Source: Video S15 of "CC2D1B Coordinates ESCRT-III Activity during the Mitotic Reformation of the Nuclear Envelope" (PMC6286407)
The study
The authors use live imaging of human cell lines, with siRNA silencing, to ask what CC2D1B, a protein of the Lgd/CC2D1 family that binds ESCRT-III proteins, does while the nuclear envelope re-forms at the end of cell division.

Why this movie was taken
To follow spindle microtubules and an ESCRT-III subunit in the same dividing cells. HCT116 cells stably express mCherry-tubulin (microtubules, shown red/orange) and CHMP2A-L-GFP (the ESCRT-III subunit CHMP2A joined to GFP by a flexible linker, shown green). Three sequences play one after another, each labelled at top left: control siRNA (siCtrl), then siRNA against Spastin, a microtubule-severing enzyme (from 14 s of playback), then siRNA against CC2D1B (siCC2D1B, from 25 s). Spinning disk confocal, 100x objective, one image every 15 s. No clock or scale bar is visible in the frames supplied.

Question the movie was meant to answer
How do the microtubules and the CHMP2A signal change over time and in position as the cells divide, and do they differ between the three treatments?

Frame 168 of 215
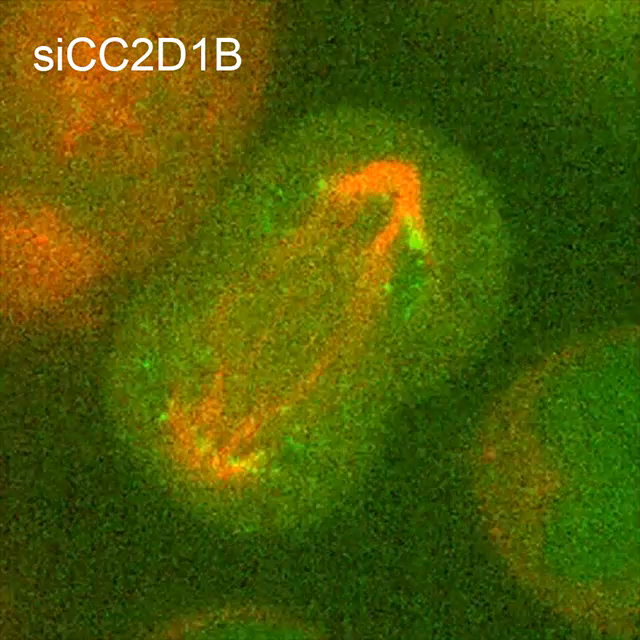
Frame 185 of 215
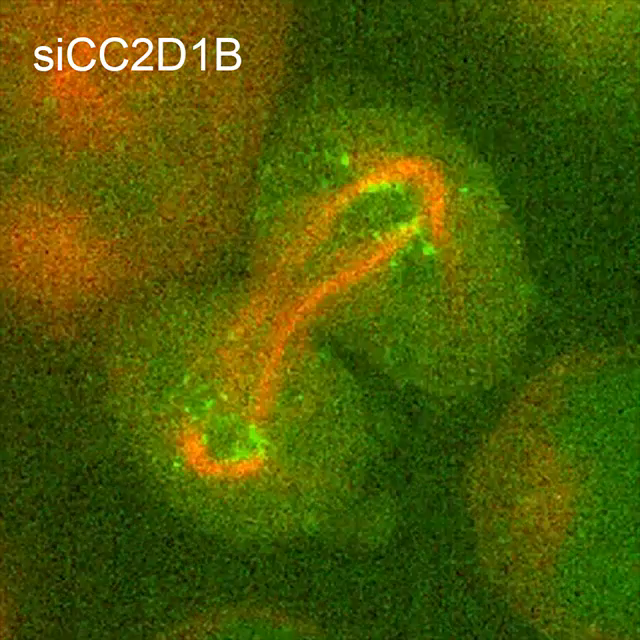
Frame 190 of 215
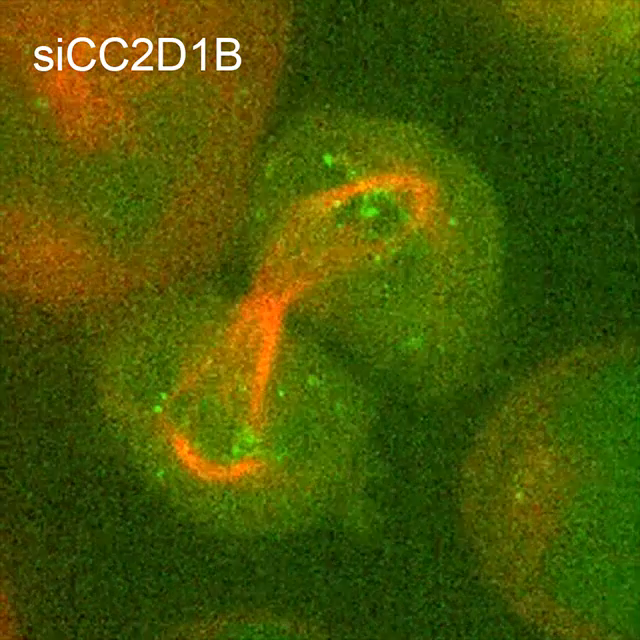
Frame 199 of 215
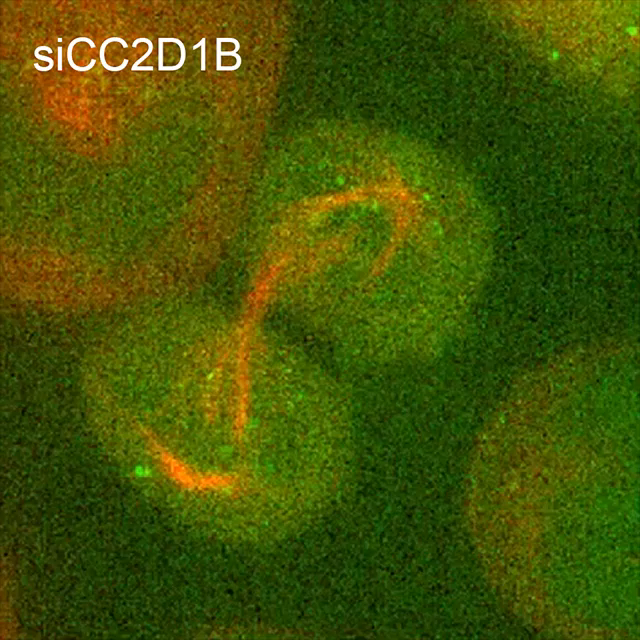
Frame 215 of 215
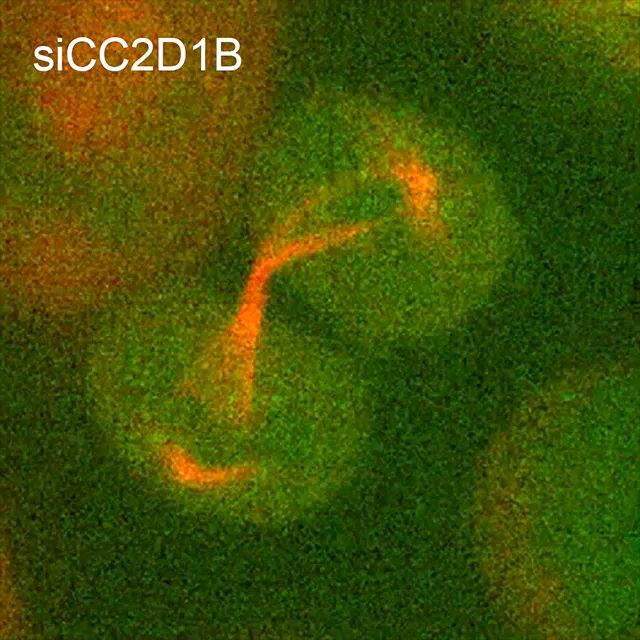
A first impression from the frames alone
CC2D1B-depleted daughters do not develop broad tubulin-excluding nuclei. In the control, large regions that exclude mCherry-tubulin open beside the bridge tips by about frame 52 and are obvious by frame 68. The Spastin-depleted daughters also show tubulin-poor regions late. In the CC2D1B-depleted cell, the upper daughter shows mainly one small oval hemmed in by microtubules. The lower daughter shows no clear tubulin-poor nucleus up to frame 215, although most CHMP2A foci have gone. Soluble tubulin is normally kept out of nuclei, so its exclusion is an unplanned readout of envelope closure and nuclear growth. A leaky or slowly expanding nucleus after an apparently completed ESCRT-III round would be a functional consequence the notes say cannot be judged. A tilted or small nucleus, or a focal plane above it, could look the same.

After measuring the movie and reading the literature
Tubulin-poor pockets do form without CC2D1B
In the one CC2D1B-depleted cell filmed, both daughters (2 of 2) show tubulin-poor pockets where nuclei would be, four of five of them at least as deep as in the one control cell at the same time, but microtubules that stay in place split them up, so the nuclei look small or missing.

Three tests that the question needs cannot be run here: this cell has no DNA marker, no z-stack and no import reporter. There is one cell per condition, so what follows concerns that cell.

The first reader saw broad tubulin-poor nuclei in control but only one small oval in the CC2D1B-depleted pair, and suggested leaky or slowly growing nuclei. The comparison was uneven. Counting from furrow onset, the CC2D1B sequence ends about 49 frames later and the control about 72, so the last CC2D1B frame matches control frame about 62. The CC2D1B field also has different display levels and bright neighbours.

Averaged images show pockets in both CC2D1B daughters, beside the bundle as well as in the oval. At matched frames, control lobes measured 1.29-1.55 (rim over minimum) and the CC2D1B pockets 1.13, 1.58, 1.87, 1.61 and 1.50. Elsewhere in the same CC2D1B cell 88 seeds gave a median of 1.00 and a maximum of 1.48. Four of five pockets, in two of two daughters, are therefore above every null seed. Exclusion is not late either: 4 of 5 CC2D1B pockets were already 1.29 or more at frame 194, when control lobes were at 1.00-1.21.

Some results go the other way. The upper-left pocket falls inside the null by frame 212 and does not deepen as its control counterpart does. The lower-right pocket is within the null at frames 188-194. The lower-left dims little. The oval is rimmed by microtubules, which inflates its ratio. Pocket area was too unstable to compare.

The clear difference is in the middle. Control lobes join once polar and bridge microtubules separate, and one CC2D1B-rescued cell shows the same continuous band. In the silenced cell microtubules still cross the gap. That the pockets are nuclei and that the bundle pierces them is inference, though it agrees with the source paper: this cell in Figure 6E, slower loss of nuclear spindle tubulin in 6H, and transnuclear tunnels in Figure 7.

Slow growth is disfavoured by the paper's statement that expansion is unaltered and by overlapping chromatin areas in one cell per condition in Video S10. Leakiness is reported in the paper by GFP-NLS, but this movie neither adds to it nor rules it out. Because tubulin is actively exported after mitosis, its exclusion would not report sealing cleanly.

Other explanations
1. Leaky nucleus (first reader): about 12% as a main cause. For: nuclear GFP-NLS recovers more slowly; upper-left pocket fails to deepen; S16 interphase nucleus/ring red ratio, background-corrected by my arithmetic on a check, is roughly 0.3-0.4 control versus 0.45-0.5 CC2D1B, but n = 1 nucleus each, plane uncontrolled. Against: 4 of 5 pockets are at least as deep as matched control. The needed test, soluble tubulin inside H2B-masked nuclei in z-stacks, cannot be run.
2. Slow nuclear growth: about 4%. Against: paper states nuclear expansion unaltered (Fig S1F not available to view); in S10 (n = 1 cell, 2 daughters each) chromatin area rises 13.1k to 20.6k and 10.6k to 14.8k px in control, 14.0k to 19.8k and 11.7k to 17.9k px after silencing. Pocket area in S15 was too unstable to test this.
3. Focal plane or tilt alone: about 9%; likely a contributor. Against: pockets are in plane. No z-stack to exclude it.
4. Display alone: unlikely, because the crossing bundle is visible at every scaling used.

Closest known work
Nearest: PMC6286407 (source, opened). Same cell and same persistent microtubules, with slower NLS recovery and normal expansion. Left as new: only that side pockets are measurable in this one cell, which is a minor detail.
PMC6451007 (opened): tubulin trapped at envelope reassembly is exported by CRM1; differs in having no ESCRT or CC2D1B test; means exclusion is not a clean sealing readout.
PMC5069351 (opened): CHMP7 depletion weakens post-mitotic GFP-NLS compartmentalization; different protein and reporter.
PMC12607486 (review, opened): without Spastin spindle microtubules are not disassembled, impairing resealing.
PMC8324300: abstract in search results only, not opened.

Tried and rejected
Red/green ratio maps were tilted by bright neighbours. Mode normalisation picked background. Half-depth pocket area jumped from 0 to 18,339 px in control and is not used. In a check CC2D1B f206 and f212 were set against control f62; the proper partners are f53 and f59, corrected in a check. The 20-seed null in a check was too small and was replaced; the larger null reaches 1.48, which weakens the upper-left pocket. S16 ratio not used as evidence (n = 1 each). S1 viewed, not measured.

